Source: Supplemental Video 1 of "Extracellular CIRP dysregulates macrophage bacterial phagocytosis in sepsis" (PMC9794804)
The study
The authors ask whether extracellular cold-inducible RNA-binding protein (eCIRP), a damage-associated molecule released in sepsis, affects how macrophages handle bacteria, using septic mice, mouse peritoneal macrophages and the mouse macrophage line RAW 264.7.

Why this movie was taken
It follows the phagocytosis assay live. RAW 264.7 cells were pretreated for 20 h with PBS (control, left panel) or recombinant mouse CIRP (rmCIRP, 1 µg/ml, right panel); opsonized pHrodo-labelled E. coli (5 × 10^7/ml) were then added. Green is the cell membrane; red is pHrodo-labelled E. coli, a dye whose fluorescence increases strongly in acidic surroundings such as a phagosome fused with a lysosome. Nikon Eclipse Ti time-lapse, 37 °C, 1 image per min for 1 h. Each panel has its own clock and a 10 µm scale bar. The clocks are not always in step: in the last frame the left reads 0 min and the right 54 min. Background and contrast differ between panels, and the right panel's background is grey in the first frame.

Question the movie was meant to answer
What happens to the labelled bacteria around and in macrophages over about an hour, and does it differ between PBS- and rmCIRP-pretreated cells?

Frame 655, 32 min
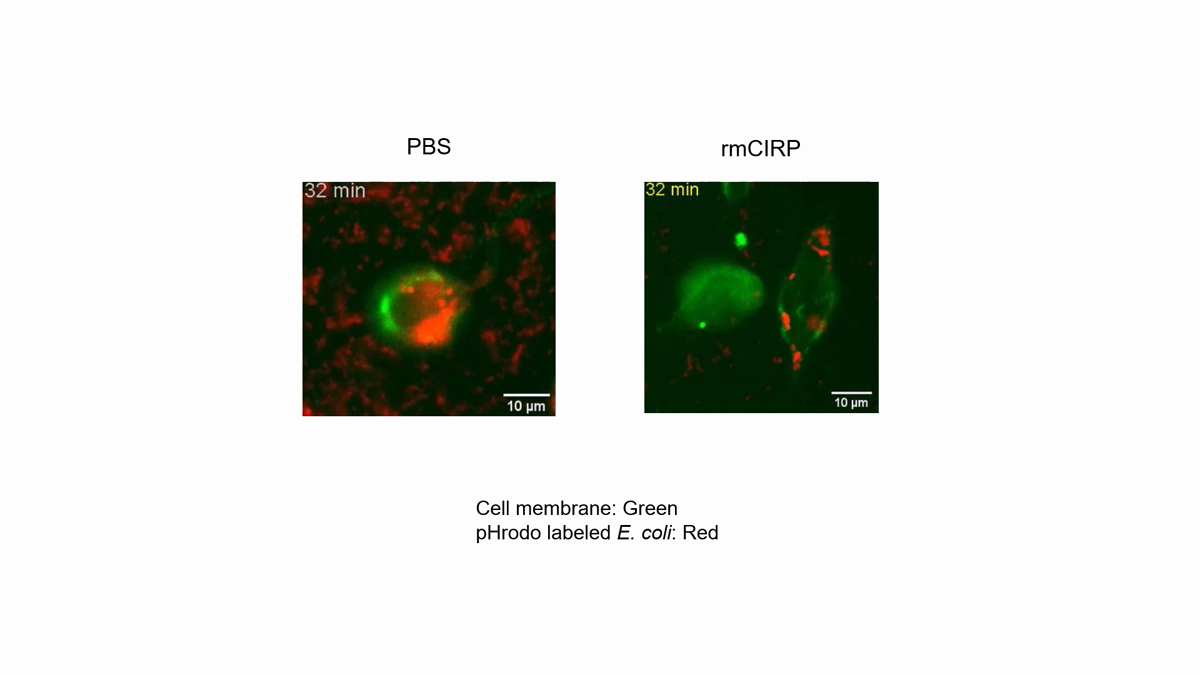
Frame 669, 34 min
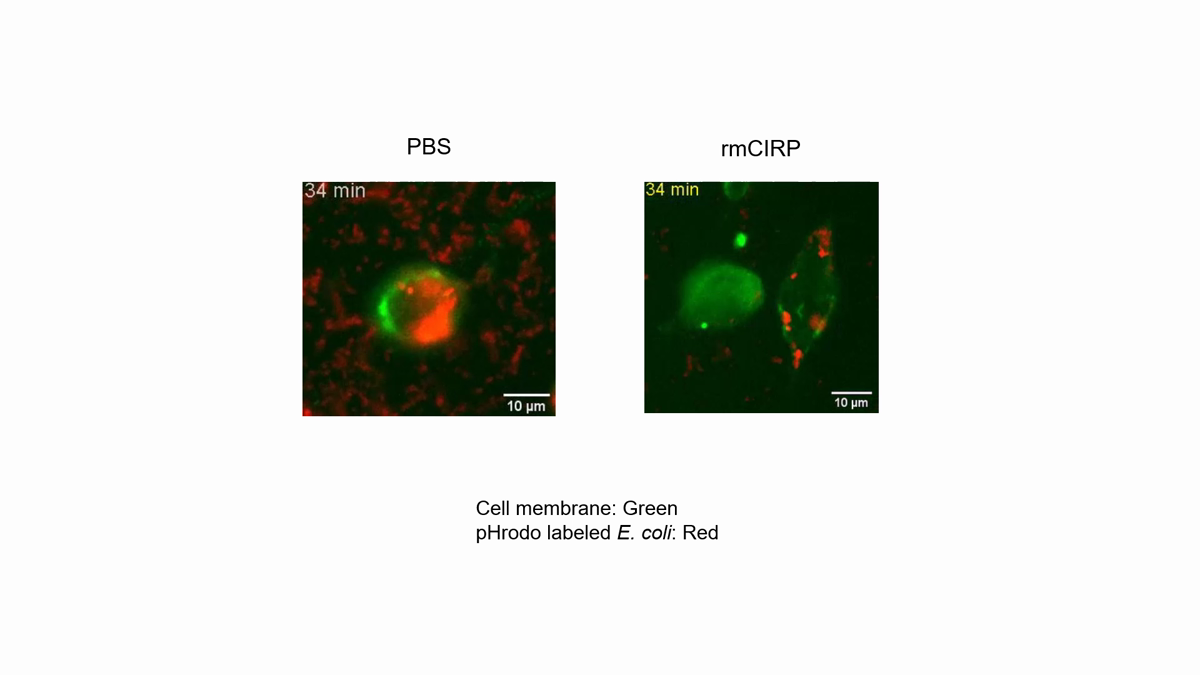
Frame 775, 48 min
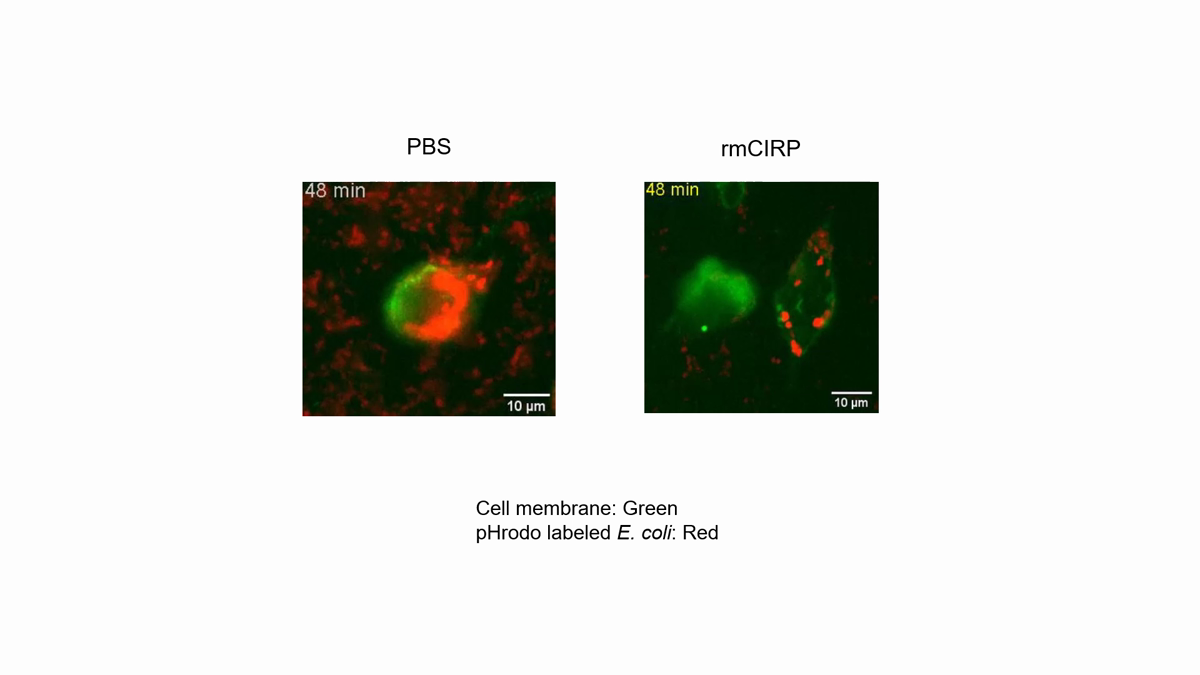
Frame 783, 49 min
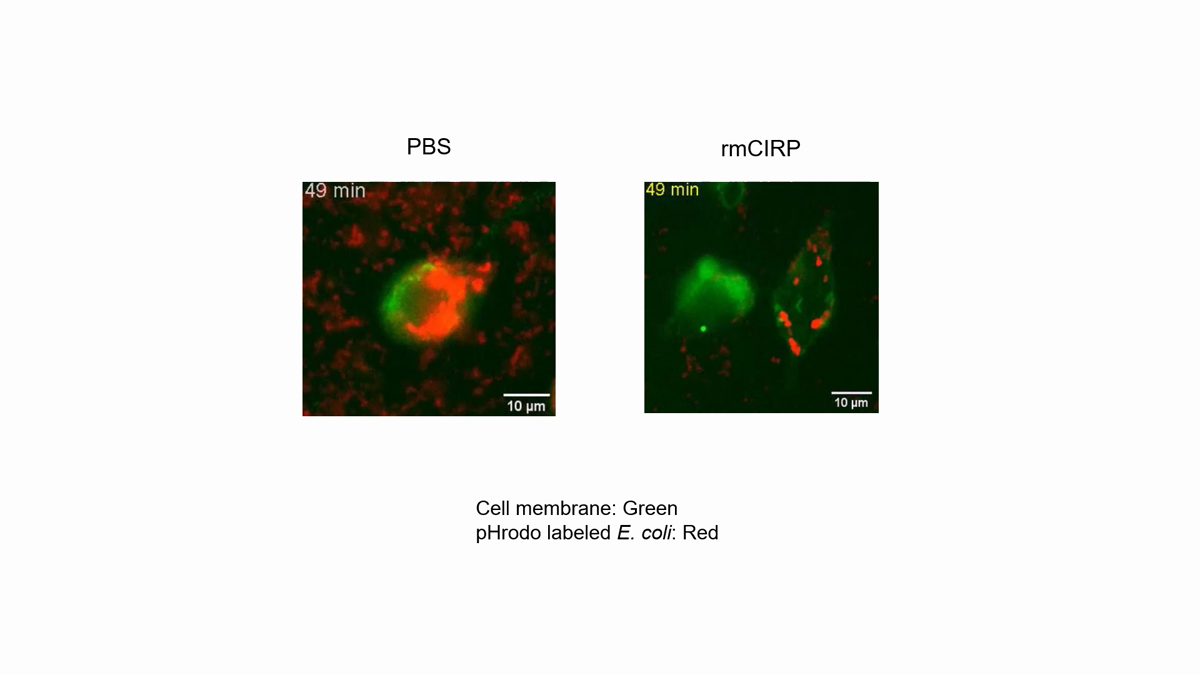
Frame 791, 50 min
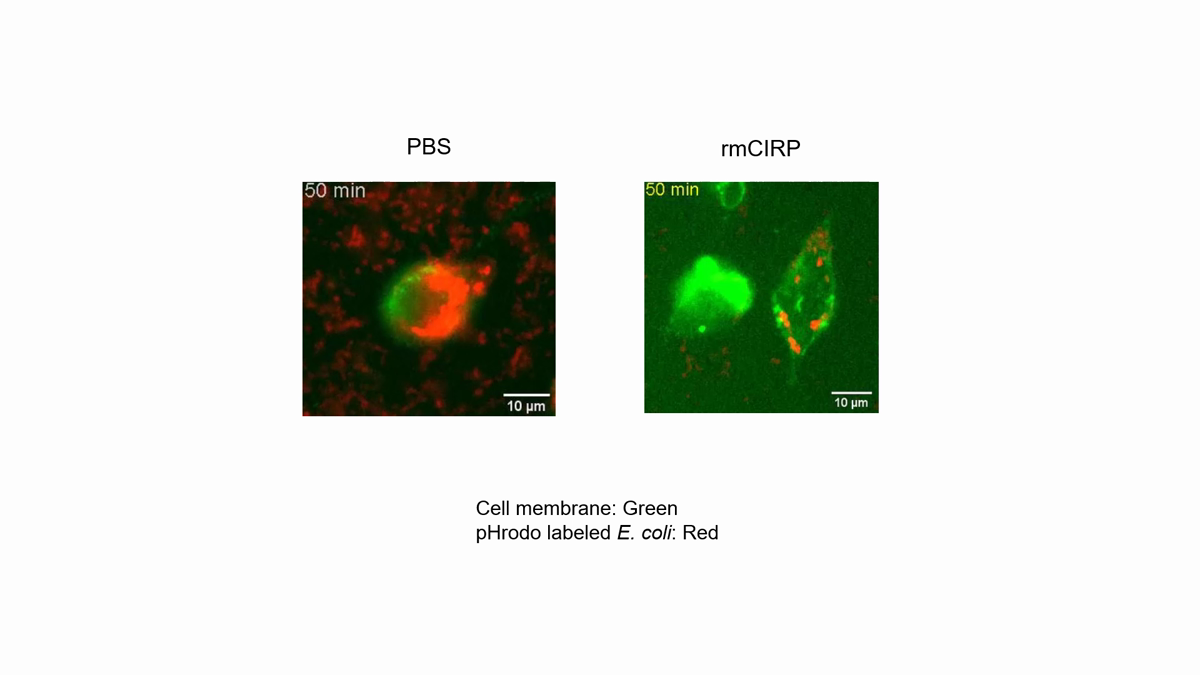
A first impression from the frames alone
A membrane-labelled body vanishes within about a minute, just as a knob appears on the facing margin of the macrophage. Frames: the body stays beside the cell through 34 min, shifts more than 1 µm toward it by 35 min, and is gone by 36 min. At that time a knob is present on the facing margin and lasts for many minutes. Specks of bacteria lie at the knob's base, where a strand of bacteria previously ended. Established: macrophages engulf apoptotic bodies and vesicles, and can retract membrane tethers. Inference: a cell that takes up few bacteria may have recaptured a tethered membrane body, possibly with attached bacteria, so cargo choice or membrane recycling may differ from bacterial phagocytosis. The knob is much dimmer than the body, so coincidental blebbing as the body floats away remains a real alternative.

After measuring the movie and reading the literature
A macrophage probably snatches a nearby membrane particle
In one event, a bright membrane-stained particle about 2.5 µm wide beside a CIRP-treated macrophage vanished within a minute while a blurred knob holding about the same light appeared on the cell about 5.5 µm away, so the cell probably captured it, but the movie cannot show whether it was swallowed or whether CIRP had anything to do with it.

This is one event, on one of two rmCIRP cells in one movie. No z data, marker or matched control exists, so engulfment and any role of CIRP are untested.

Beside the macrophage lies a bright membrane-labelled body about 2.5 µm wide. It hardly moves for twenty minutes, shifts 1.2 µm at 35 min and is gone at 36 min, when the facing margin carries a knob absent a minute earlier. Background and neighbouring cell are steady across that step, so the change is in the specimen.

The first reader could not choose between recapture and a floating body plus a coincidental bleb, because the knob is dimmer. Summed light favours capture. The body's place loses 26,242 units and the knob gains 27,686; that local gain is the largest of 47 image pairs, the next being 16,384. The knob is dim because the light is spread wider. The body's last step points toward the knob while bacteria just above stay still, against flow. The knob travels with the cell to 53 min and is sharper at 51 min, as a discrete object changing focus would be.

Two results weaken this. Regional light outside the body also jumps by 17,000 to 27,000 units at three other steps with no capture; two accompany background changes, one does not. The body is clipped, so equal light is only approximate. I therefore rest on the local gain and put capture at about 0.8.

Engulfment is not shown: a body stuck on the upper surface would look the same under widefield defocus. No pulling thread is visible. Red specks appear at the knob base at 36 min and dim red remains, but the strand named by the first reader had mostly faded by 34 min and ended about 5.6 µm away, so bacteria carried in by the body are possible, not shown. Cargo choice and membrane recycling are not supported: there is no PBS event, and the neighbouring rmCIRP cell gathers many bacteria.

The paper uses the video for bacterial uptake and acidification; the passages, Figs 1, 3, 4 and 6 and the supplement text do not mention the event. Supplementary Fig 1 could not be opened. The nearest paper opened shows macrophages, including RAW 264.7, handling apoptotic material with attached bacteria; eCIRP is later reported to reduce microglial efferocytosis. What remains is a single, probably ordinary, capture of debris.

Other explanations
(1) Coincidence: body leaves, cell blebs from its own membrane, about 0.12. For: knob round, blurred, dimmer at peak; regional light can jump by a similar amount at other times (3 of 46 other steps over 15k). Against: the gain is local to the knob, and the neighbour and background are steady at that step, so a matching signal rise confined to this spot would be needed. (2) Passive capture: body lifts, drifts and settles on the cell top. This is a sub-form of the main reading (about 0.3 of the total). For: widefield light survives defocus. Against: directed step, moves with the cell, neighbouring bacteria still. (3) Retraction of the cell's own tethered membrane, about 0.07-0.1, overlapping with the main reading. For: established that macrophages retract membrane. Against: no tether in averaged faint green; label stayed as a lump for 17 min, a weak test because Membrite is covalent (established knowledge). (4) Display or editing artefact, below 0.03: no jump in neighbour or background at 34-36 min.

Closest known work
Nearest: PMC13645013 (opened in part): macrophages, including live RAW 264.7, engulf apoptotic cells intact but pull P. aeruginosa off bacteria-laden apoptotic cells; 15-20% of vesicles carry mixed cargo. Same: macrophage meeting dead-cell material near bacteria. Differs: defined targets and markers, no CIRP; here the body's identity and bound bacteria are unproven. What is left as new: only one unlabelled instance in a CIRP-treated cell. PMC3791455 (opened in part): macrophage filopodia hook E. coli but did not pull in adherent ones; it cites work on filopodia as tentacles pulling targets to the cell body. Same: contact at a distance. Differs: no filopodium seen here. PMC12324571 (opened in part): eCIRP impairs microglial efferocytosis, with less p-cofilin and Rac1 mRNA; opposite to a preference for debris. Abstracts only: PMC7262594 (two modes of debris engulfment in Drosophila macrophages) and PMC12528690 (large vesicles left at sites of cell death).

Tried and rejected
Stage drift (neighbour shift 0-2 px); scaling glitch at the event (none); global brightness rise at the event (neighbour +102); visible tether (none); strand end matching the speck (about 5.6 µm apart). Withdrawn: my first statement that a lost body would be a 15-SD drop in regional light, because that light jumps by 17-27k at three other steps. The a check null kept the mis-scaled 50-min frame and dropped 49 min; a check replaces it. The knob's Gaussian integral (81k) has a negative baseline and is not used. The bead track in a check locked onto other structures. PBS panel searched by eye for a similar event: no free body, so uninformative.

